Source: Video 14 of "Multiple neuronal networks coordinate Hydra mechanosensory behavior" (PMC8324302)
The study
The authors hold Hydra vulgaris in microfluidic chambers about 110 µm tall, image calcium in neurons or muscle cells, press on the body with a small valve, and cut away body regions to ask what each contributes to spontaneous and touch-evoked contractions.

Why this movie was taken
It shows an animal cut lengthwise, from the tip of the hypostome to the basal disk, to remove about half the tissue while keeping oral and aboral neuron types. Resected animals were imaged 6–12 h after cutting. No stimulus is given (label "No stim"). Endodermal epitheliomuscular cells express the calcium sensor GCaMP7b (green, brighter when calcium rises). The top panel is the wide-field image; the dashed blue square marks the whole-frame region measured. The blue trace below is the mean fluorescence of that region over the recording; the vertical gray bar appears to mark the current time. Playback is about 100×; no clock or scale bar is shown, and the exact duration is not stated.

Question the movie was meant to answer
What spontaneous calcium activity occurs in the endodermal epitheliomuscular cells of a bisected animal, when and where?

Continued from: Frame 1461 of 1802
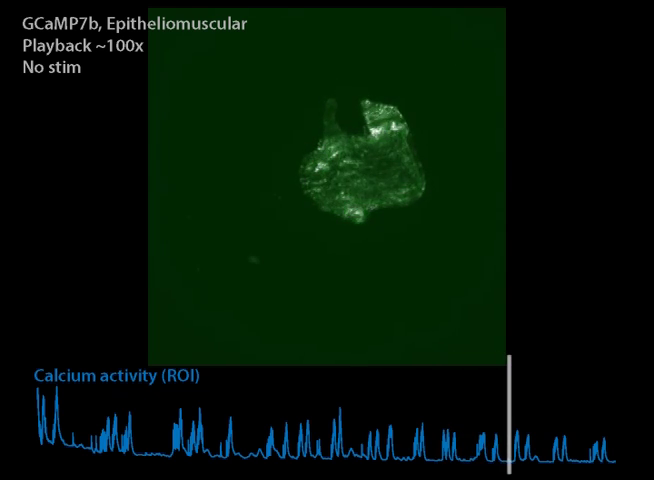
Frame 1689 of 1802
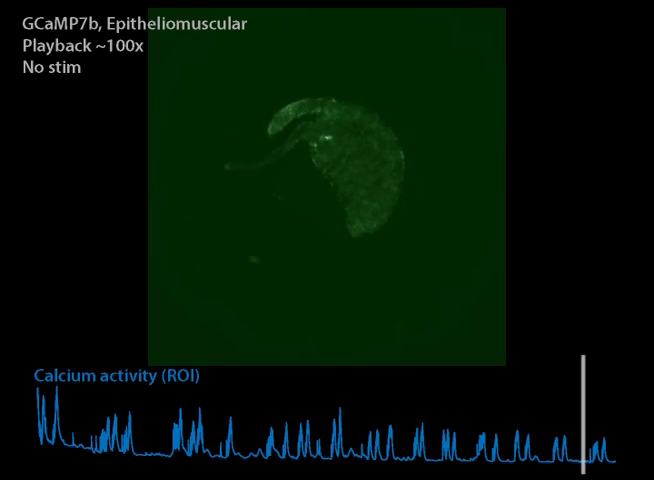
The half-animal's contraction burst ends, and it enters a long rest in which only oral tissue stays active. Endodermal cells of the column and foot end have cleared most of their calcium early on, while body lengthening follows more slowly: the squat sac rounds up, then becomes a long, bent ovoid. As in earlier rests, release of unlabelled ectodermal muscle probably drives this. The bend may reflect uneven muscle tone, perhaps made worse by the missing half.

A compact oral spot outlasts the burst, fades, returns intensely and weakens again without a body-wide pulse. This further supports local calcium renewal, though mouth folding remains possible.

Both tentacles extend and dim, and the blunt one loses its strong signal as it lengthens. Late in the rest it shortens, thickens and brightens again while its neighbour stays thin and dim. Separate tentacle drive is likely, though bunching contributes. The column stays long and near rest with no pulse in its signal, so this activity has not recruited it.

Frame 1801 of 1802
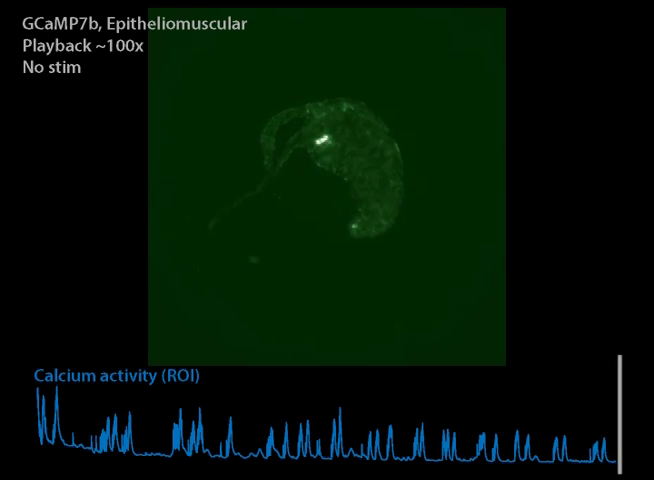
The half-animal ends the movie at rest, with local activity at its mouth, foot and one tentacle but no body-wide pulse. Endodermal cells of the column stay near resting calcium as the body narrows slightly and keeps its bend, so whatever relaxed the lengthwise muscle still holds. The compact oral spot brightens early and ends as an intense paired patch, again without recruiting the column; this fits local calcium renewal, though mouth folding could add to it. Late on, a small spot also lights at one edge of the foot tip, so foot-end cells can probably activate locally too, unless this is wound-edge calcium or exposed tissue.

The blunt tentacle lengthens and dims, briefly shortens and brightens, then extends again. Its neighbour stays thin and faint, further supporting separate tentacle drive.

The bar reaches the end of the trace, but the pulses and rests seen in the tissue over the whole movie match only about the first fifth of it. The dim column is therefore a true rest, and later trace peaks come from activity that is not pictured. Overall, half the tissue sustained spontaneous body-wide pulses, usually strongest at the foot end, alongside separate oral and tentacle activity.

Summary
Half a Hydra, with about half its nerve net, kept contracting and relaxing without touch. At least 39 body-wide endodermal pulses, spanning foot end, column and tentacle bases, came singly or in trains, probably through nerve-net volleys and gap-junction coupling, and cleared without a visible front. The movie opens at the end of one burst (1–37), with the column dim by about 61. Bursts followed at 69–129 and 245–313, then a long rest and elongation broken by single weak pulses at 553, 841 and 913, each followed by a small shortening (column 7–9% wider). Trains at 981–1117, 1173–1229 and 1321–1449 each built to strong pulses and a squat body. No pulse followed 1449; the body ended long and bent (1801). From 245 on, each contraction opened with weak calcium pulses before most of the shortening, while the strongest calcium came once the body was already nearly squat; unlabelled ectodermal muscle probably does much of the shortening. Oral patches and single tentacles also activated while the column rested.

The tissue frames match only about the first fifth of the drawn trace, although the bar sweeps all of it. If the trace spans about 100 minutes, as in the companion stimulated recordings, the pictured tissue covers about 20 minutes (roughly 0.65 s per frame), pulses within trains are about 5–20 s apart, and the final rest lasts nearly 4 minutes.

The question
The movie answers this largely. The half-animal's endodermal cells show repeated spontaneous pulses, grouped in bursts separated by rests of up to 240 frames, then a final pulse-free stretch of about 350. Pulses span column, foot end and tentacle bases, usually strongest at the foot; in the strongest (1–13, 301) the column becomes about as bright. Between them the column is dim, while oral patches (549, 1317, 1801) or a tentacle (837) stay active. The trace shows that such activity continued after the pictured part. Origin and direction remain unclear because sites brighten together at this sampling. The companion recording of an intact animal shows more trace peaks over the same trace width (66 against 36 by the same count), but with one animal each this cannot establish a loss of rhythm.

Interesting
1. Foot-end cells respond most in nearly every body-wide pulse, and the weak, isolated or opening pulses are the most foot-biased (841, 913, 981). In intact Hydra, foot neurons fire the first spike of a contraction burst while most body neurons are silent [PMC8144215], and gap-junction-coupled peduncle neurons are proposed as the contraction pacemaker [PMC3882753]. The half-animal, which keeps foot-end neurons, may use that same drive. The bias is clear, though thicker tissue or higher sensor expression could contribute. A companion animal without its foot still shows body-wide activations before its stimulus begins, so the foot is not strictly required. Faster imaging of neurons and muscle together would test the order.

2. A compact oral spot fades and returns without recruiting the column (549–789, 1461–1801). It could be a local oral circuit moving the mouth, or wound-edge calcium. I am moderately sure it is real calcium, since mouth folding could move bright cells in and out of view. Ratiometric imaging, simultaneous neuronal imaging and comparison with more intact animals would separate these.

3. One tentacle can brighten and shorten while its neighbour stays dim (about 689, 837, late in 1461–1689), suggesting separate tentacle drive with weak coupling to the column. I am fairly sure of the independence, less of the mechanism, because bunching adds signal. Gap-junction block or local neuron ablation at one tentacle base would test it.

